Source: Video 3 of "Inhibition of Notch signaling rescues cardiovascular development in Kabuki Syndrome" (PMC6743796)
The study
The authors made zebrafish carrying mutations in kmt2d, a histone methyltransferase gene mutated in many people with Kabuki Syndrome, and examine how the heart and blood vessels develop with and without it.

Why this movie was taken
It is the control of a pair comparing aortic arch vessel development in siblings from a kmt2d+/− by kmt2d+/− cross. This embryo is presented as wild type; wild type and heterozygous siblings were grouped together by appearance at the end of filming. The embryo is alive, anaesthetised and mounted in 0.6% agarose, in lateral view with the head to the left. Green is kdrl:GFP, which marks endothelial cells (blood vessel lining) and endocardium. Single panel, confocal, filmed in the region of aortic arch development starting at 2 days post fertilization. One image every 20 min for about 12 h (35 frames in this file). No clock is printed, and it is not stated whether the movie frames are projections or single planes. Scale bar 50 µm.

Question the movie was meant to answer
How do the vessels in the aortic arch region change over this period in a control embryo?

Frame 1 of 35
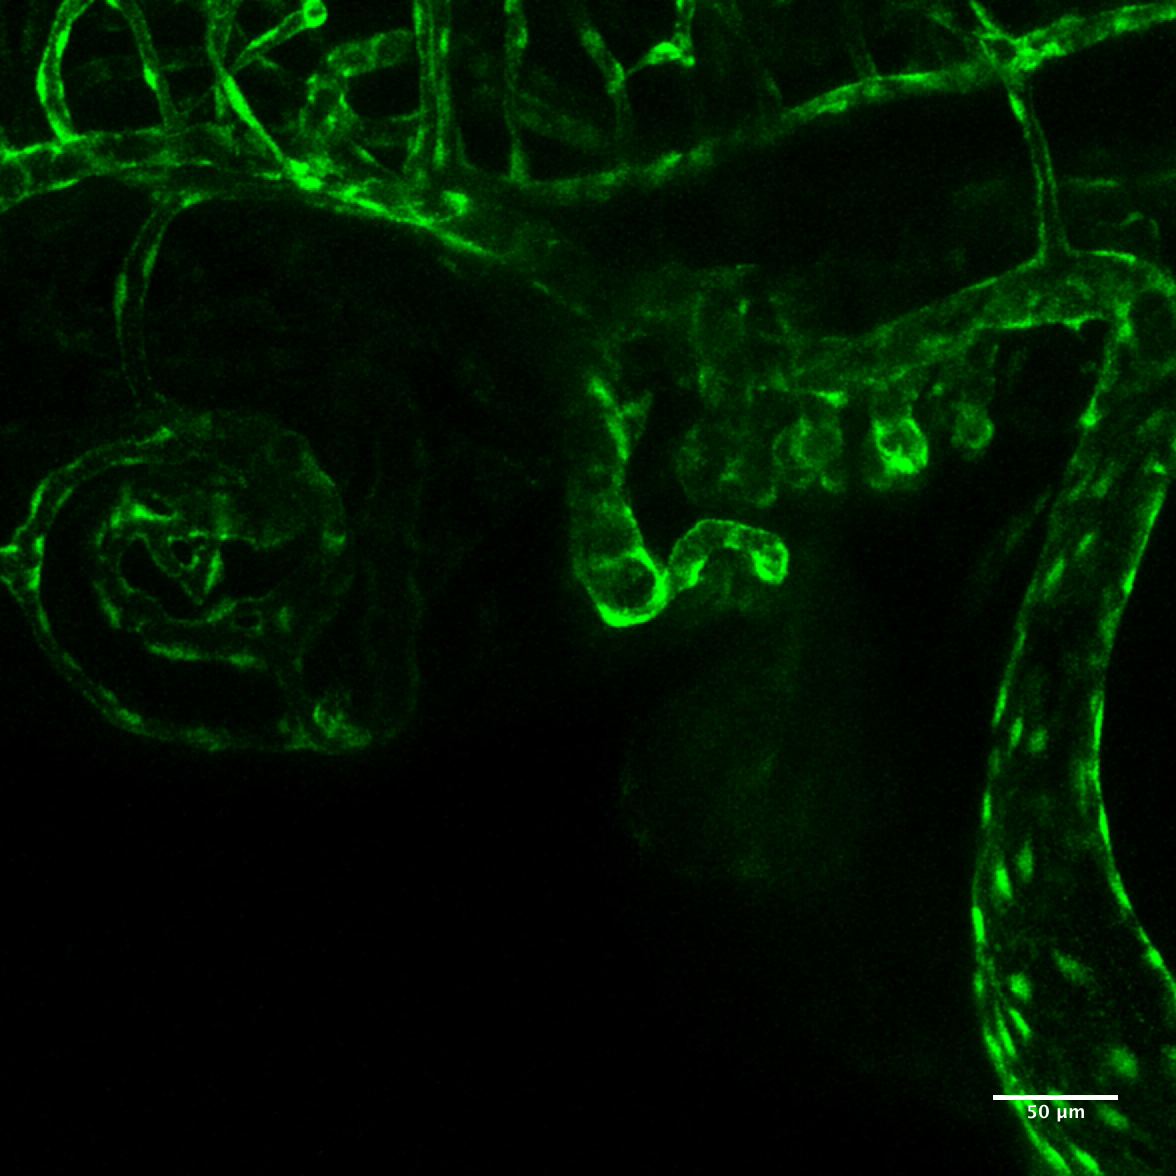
The pharyngeal circulation of this embryo is still being built. The aortic arches are paired arteries that, once complete, carry blood from the heart and ventral aorta through the pharyngeal arches to the lateral dorsal aortae. In other zebrafish work, the posterior arches (3–6) arise in head-to-tail order from progenitor clusters at their ventral roots, which sprout dorsally between about 24 and 48 hpf [PMC7847271, PMC10114070]; the fifth and sixth are reported to have lumens by about 50 hpf and flow by 52 hpf [PMC10114070]. Kmt2d methylates histone H3 lysine 4, largely at enhancers, so its loss could disturb the gene programs behind this assembly; this embryo sets the normal course.

The kdrl:GFP endothelium already lines a wide vessel behind the eye, probably the first arch, with a looped opercular branch. Farther back, four rounded endothelial profiles hang below a longitudinal vessel, the hindmost smallest at about 16 µm, consistent with arches 3–6 at staggered stages. Even the hindmost is a ring with a dimmer centre below a visible stalk, suggesting early hollowing, although flow cannot be judged. The longitudinal vessel runs into the broad common cardinal vein, so it is probably a head vein overlying the lateral dorsal aorta that the arches join. The cardinal vein, with scattered flattened endothelial cells in its wall, descends over the yolk toward the heart. The faint haze below the arches is probably endocardium, blurred by beating or out of focus.

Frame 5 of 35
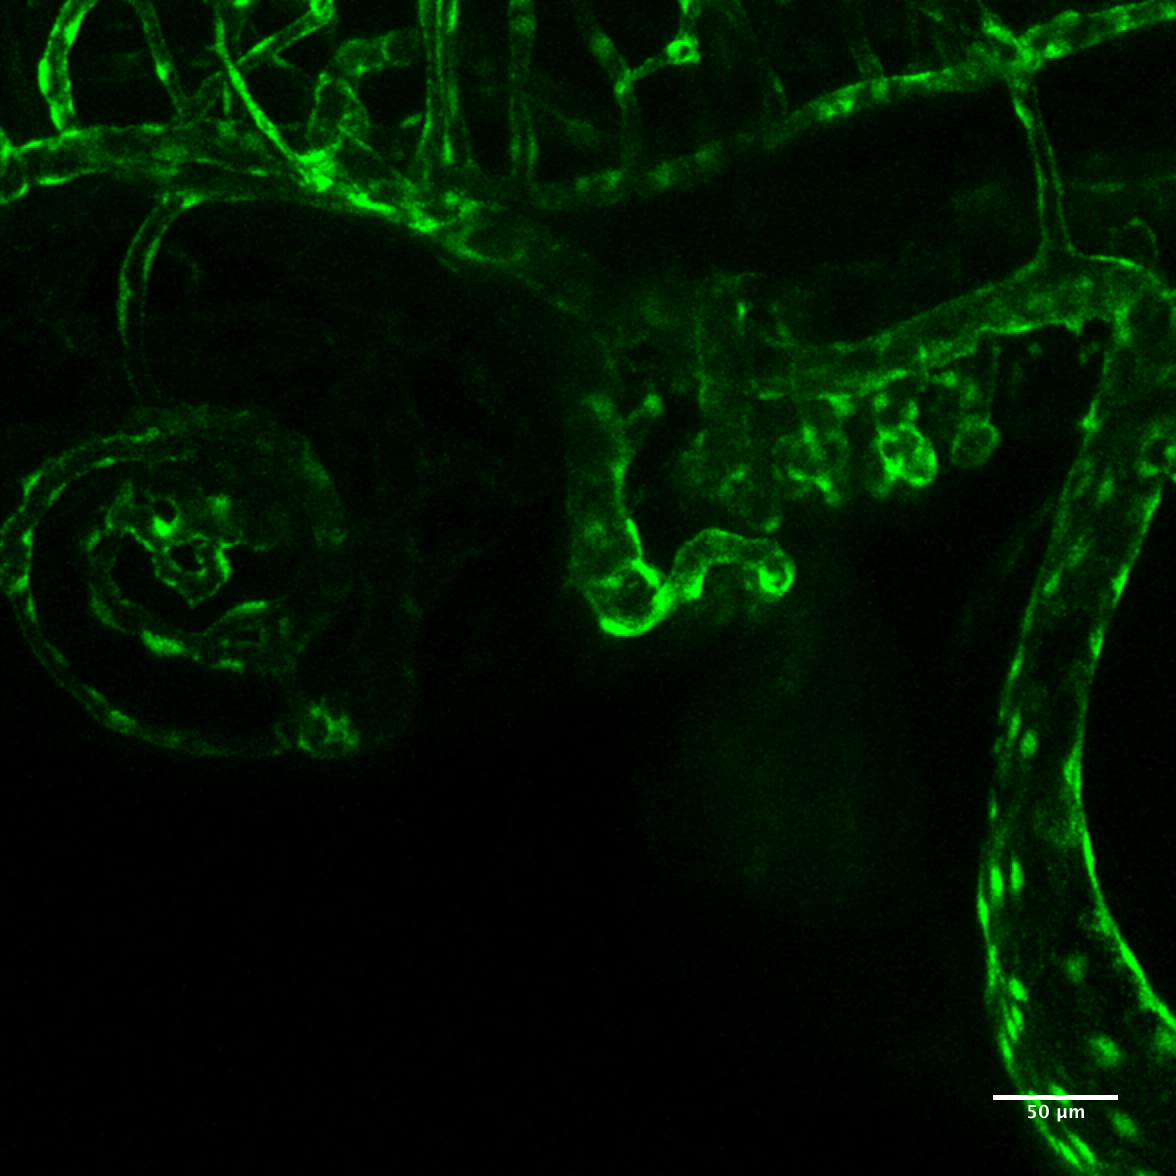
The posterior arch vessels are enlarging in this first stretch, about 80 min by the stated interval, while the foremost one advances ventrally. Its bright lower tip crosses a gap of roughly 10 µm and now lies just above the opercular branch, as expected if leading cells migrate toward a partner, although the two may only overlap at different depths. The hindmost bud widens its endothelial ring from about 9 to 13 µm between wall centres, around a dimmer interior that fits a lumen; kdrl:GFP does not show whether blood enters. The whole arch field, first arch included, moves down about 4 µm, so the buds' lower position is mostly shared growth or slight tilt. The other buds show no ventral junction, but the ventral aorta lies near the midline and could be out of view. The first-arch region and its looped branch hold their layout, although a short spur there now ends in a rounder tip.

The common cardinal vein narrows from about 60 to 48 µm midway over the yolk as its back wall moves toward the front wall. Its flattened cells largely keep their arrangement, so gradual remodelling fits better than cell loss, but slight embryo tilt could contribute.

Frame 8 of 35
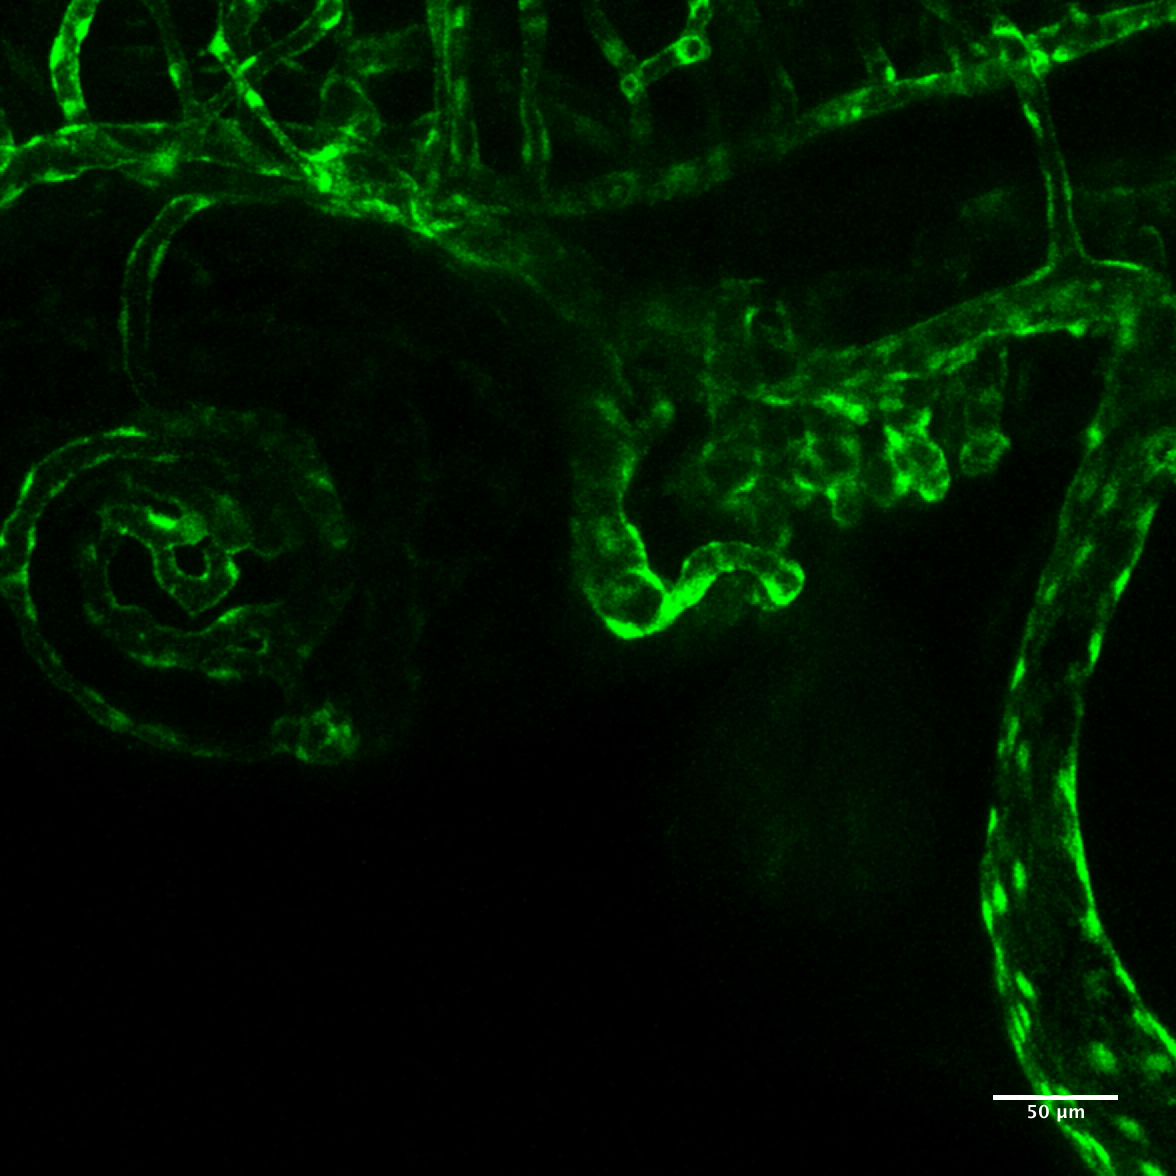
The posterior arch primordia are changing from round buds into longer shapes over this hour. The third from the back extends a small ventral knob about 5 µm beyond the shared downward drift, which fits cells migrating ventrally from its lower wall. The second from the back turns from a fairly round ring into an elongated loop tilted back, with little net ventral gain of its own. The foremost sprout's lower tip now meets the upper edge of the opercular branch, but contact and overlap at different depths look alike here. No open junction is visible, which does not show that the arches end blindly, because the ventral aorta they should join lies deeper, near the midline. The hindmost bud keeps its ring and dimmer centre below a two-walled stalk, so its hollow form is stable over the hour.

The opercular branch keeps its hooked tip, with a backward shift of only a few micrometres that is close to the general drift. The common cardinal vein goes on narrowing, from about 48 to 44 µm midway over the yolk and from 59 to 50 µm just below, at much the same pace as before, while its flattened cells keep their relative places.

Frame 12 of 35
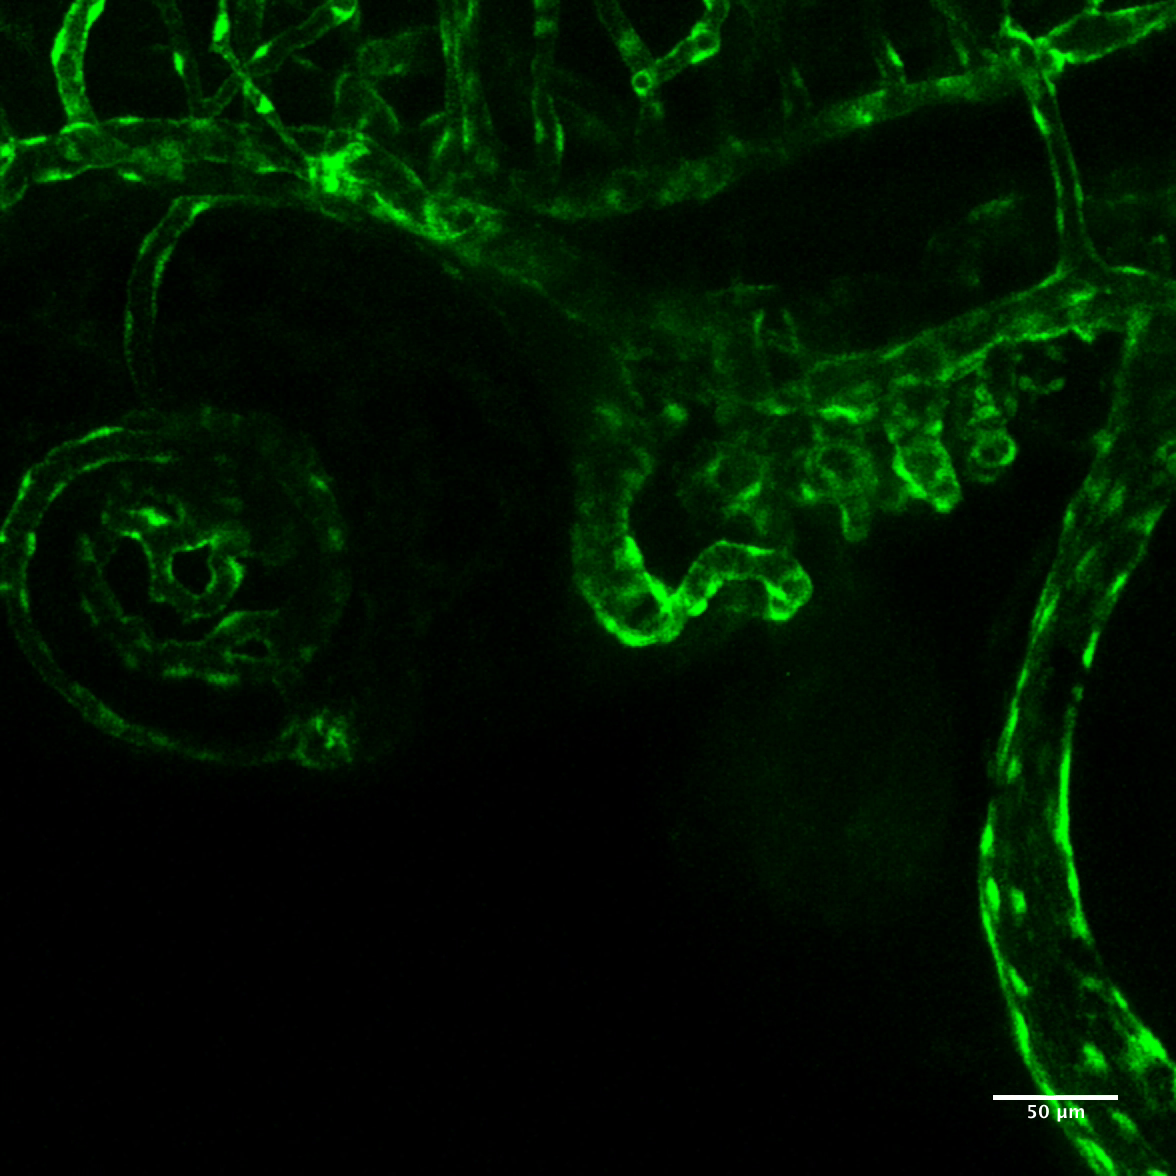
The posterior arch sprouts keep reshaping over these 80 minutes, with ventral growth slower than before. In the third from the back, the ventral knob resolves into a distinct short finger below a ring of endothelium, as expected if leading cells migrate while those behind surround a cavity; its tip drops about 5 µm, most of it shared with the whole row. The second from the back lengthens only slightly, allowing for drift. The hindmost ring brightens around its persistent dark centre, and a second, fainter arc shows just below it. A tube turning inward toward the midline would look like this, though depth is not resolved. A few bright rounded profiles appear around its stalk and behind it for only a frame or two, so they are probably mobile kdrl:GFP-positive cells rather than a new arch.

The foremost sprout's lower end opens into a small, indistinct loop over the opercular branch; a junction is possible but unproven. The opercular branch broadens from about 12 to 15 µm, consistent with lumen widening. The common cardinal vein narrows by a few micrometres, mainly over the yolk. A rounded patch of its upper wall, roughly 10–15 µm across, loses kdrl:GFP entirely; this could be a gap between wall cells or a pigment cell lying over the vein.

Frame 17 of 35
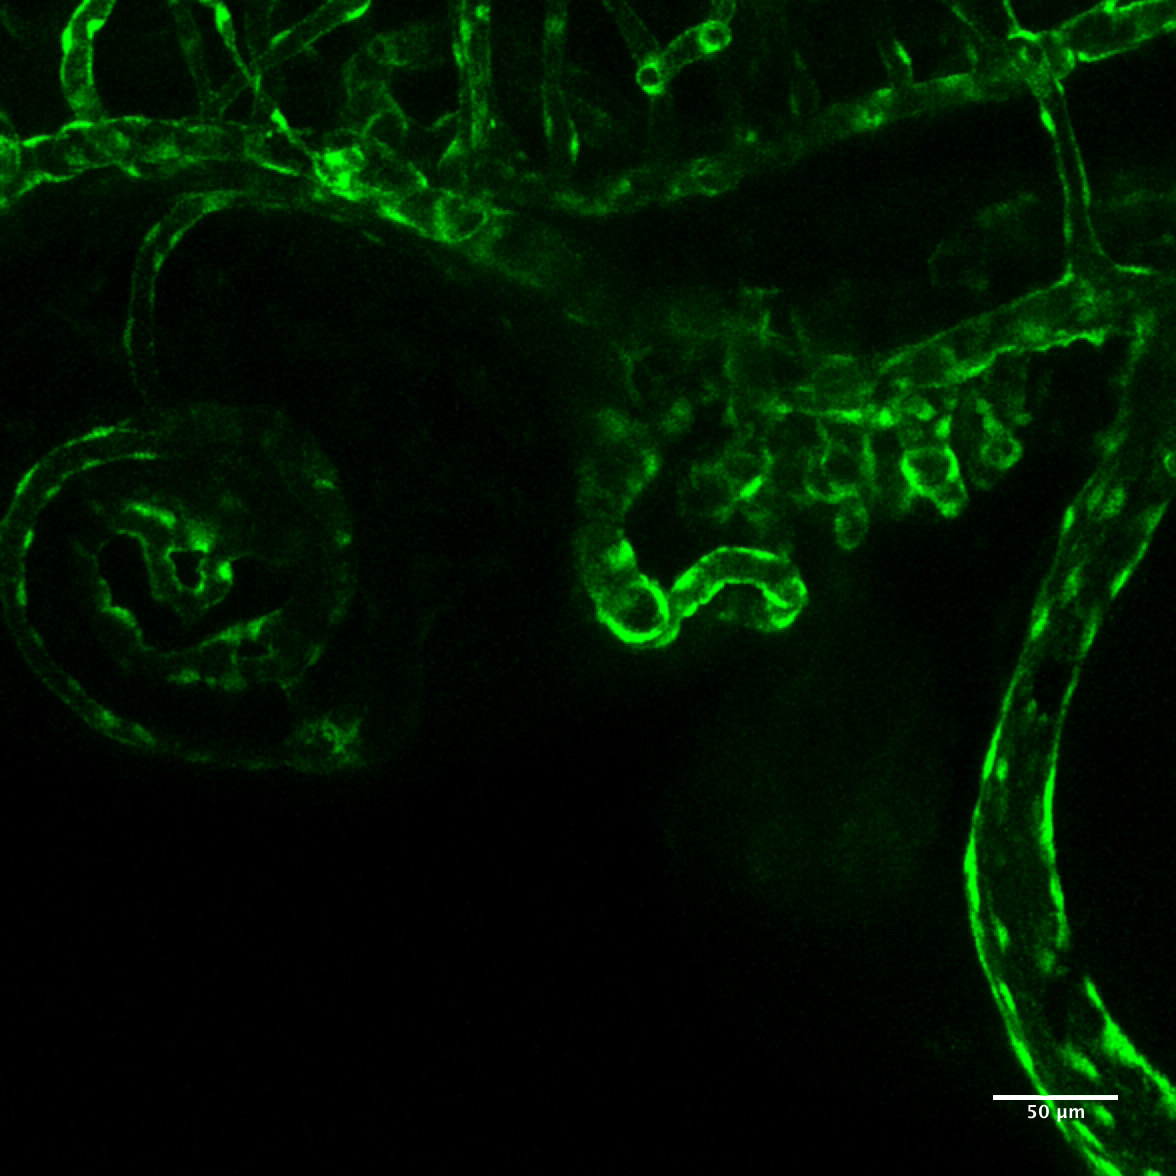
The posterior arch sprouts are now shaping and hollowing more than lengthening. In the third from the back, the ventral finger has swollen into a small bulb with a dark centre, set below a cavity flanked by two endothelial walls, while its tip gains only about 3 µm. The second has rounded out around a larger dark space. Both changes suggest lumens spreading through the sprouts, though a shift in focus could exaggerate them, and their ventral connections remain unresolved. The hindmost ring looks slightly tighter than before, so its opening is not steady.

The first arch is changing too. Its segment just above the bend fades and narrows from about 22 to 14 µm, while the bend and opercular branch stay wide and look rounder. Blood may be favouring the opercular route, but flow is not visible.

The common cardinal vein bows forward by about 6 µm with little further narrowing, while the head vessels drift slightly backward. Some of its flattened cells descend about 5–15 µm relative to a nearly stationary neighbour above, so they now rearrange, probably by migration or wall stretching; embryo tilt could contribute. The patch without kdrl:GFP in its upper wall persists with a sharper edge, and a wall cell begins to border it from below.

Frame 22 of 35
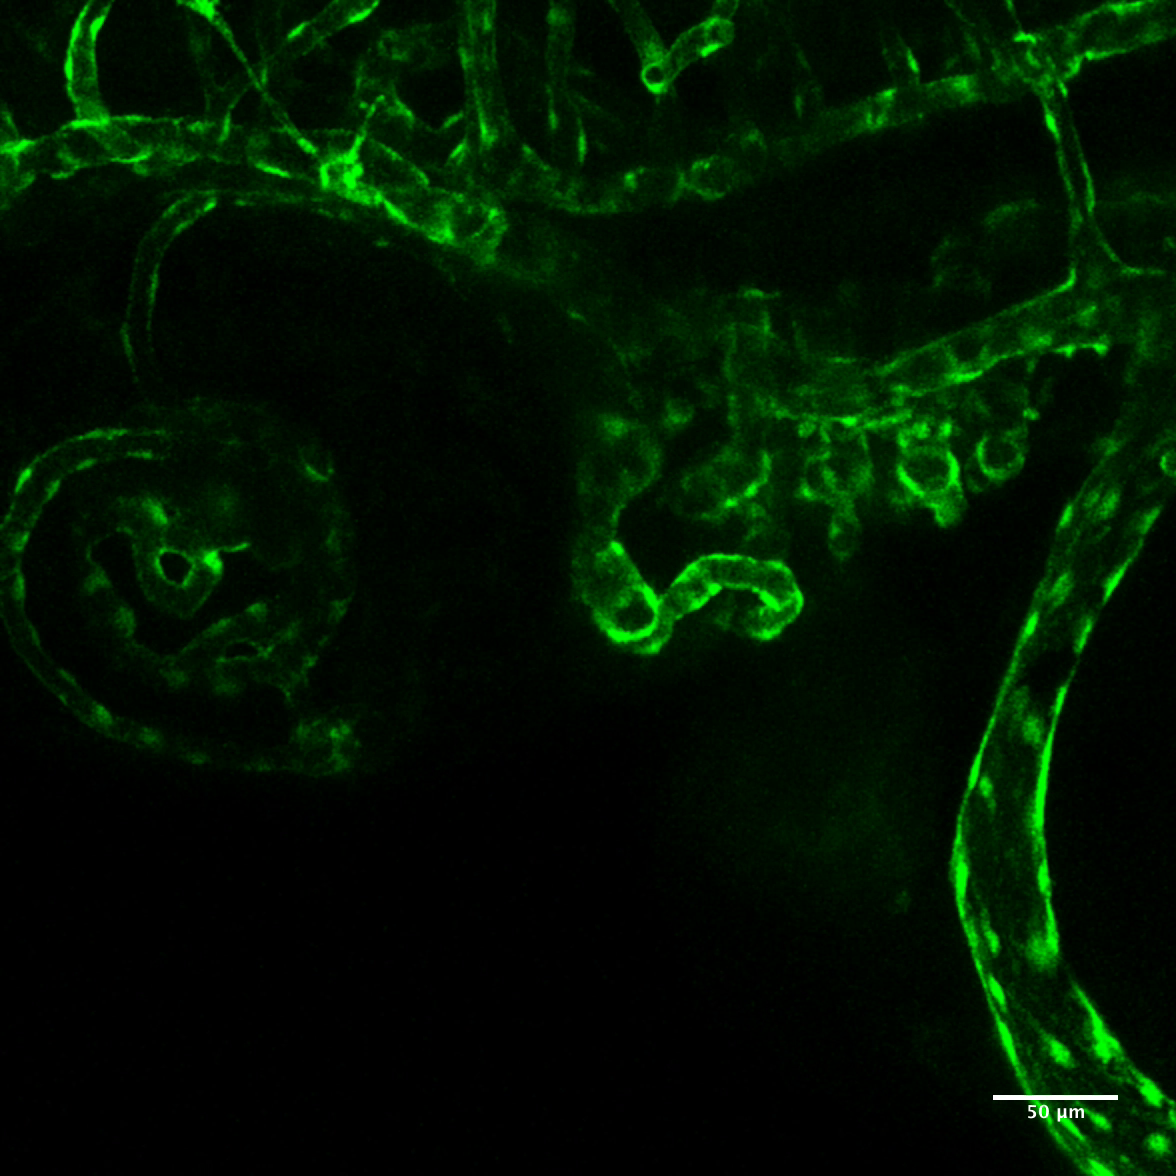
The posterior arch sprouts are now mainly enlarging, with modest ventral growth over these 100 minutes. The hindmost bud changes most clearly: its endothelial ring widens again and its dark centre grows, while it stays at nearly the same level. This renewed opening fits a lumen whose calibre varies, through cell rearrangement or through blood pressure if it is already connected. The sprout second from the back remains a broad ring with a short tip, and the third keeps its narrow ventral finger, descending about 4 µm. The foremost sprout has a broader, clearer oval outline, with a faint loop below it that reaches the opercular branch. Whether the two share a lumen cannot be told, and a small focus change could contribute.

The upper first arch remains thin, and just above the bend it narrows further, from about 21 to 17 µm. A thin crescent of endothelium begins to show below the bend, perhaps the start of a ventral limb or a deeper wall coming into view. The opercular branch keeps its width. The common cardinal vein bows forward another 5 µm or so without narrowing. Two flattened cells in its wall move 5–10 µm down while cells below hold their level, which supports local rearrangement rather than tilt alone.

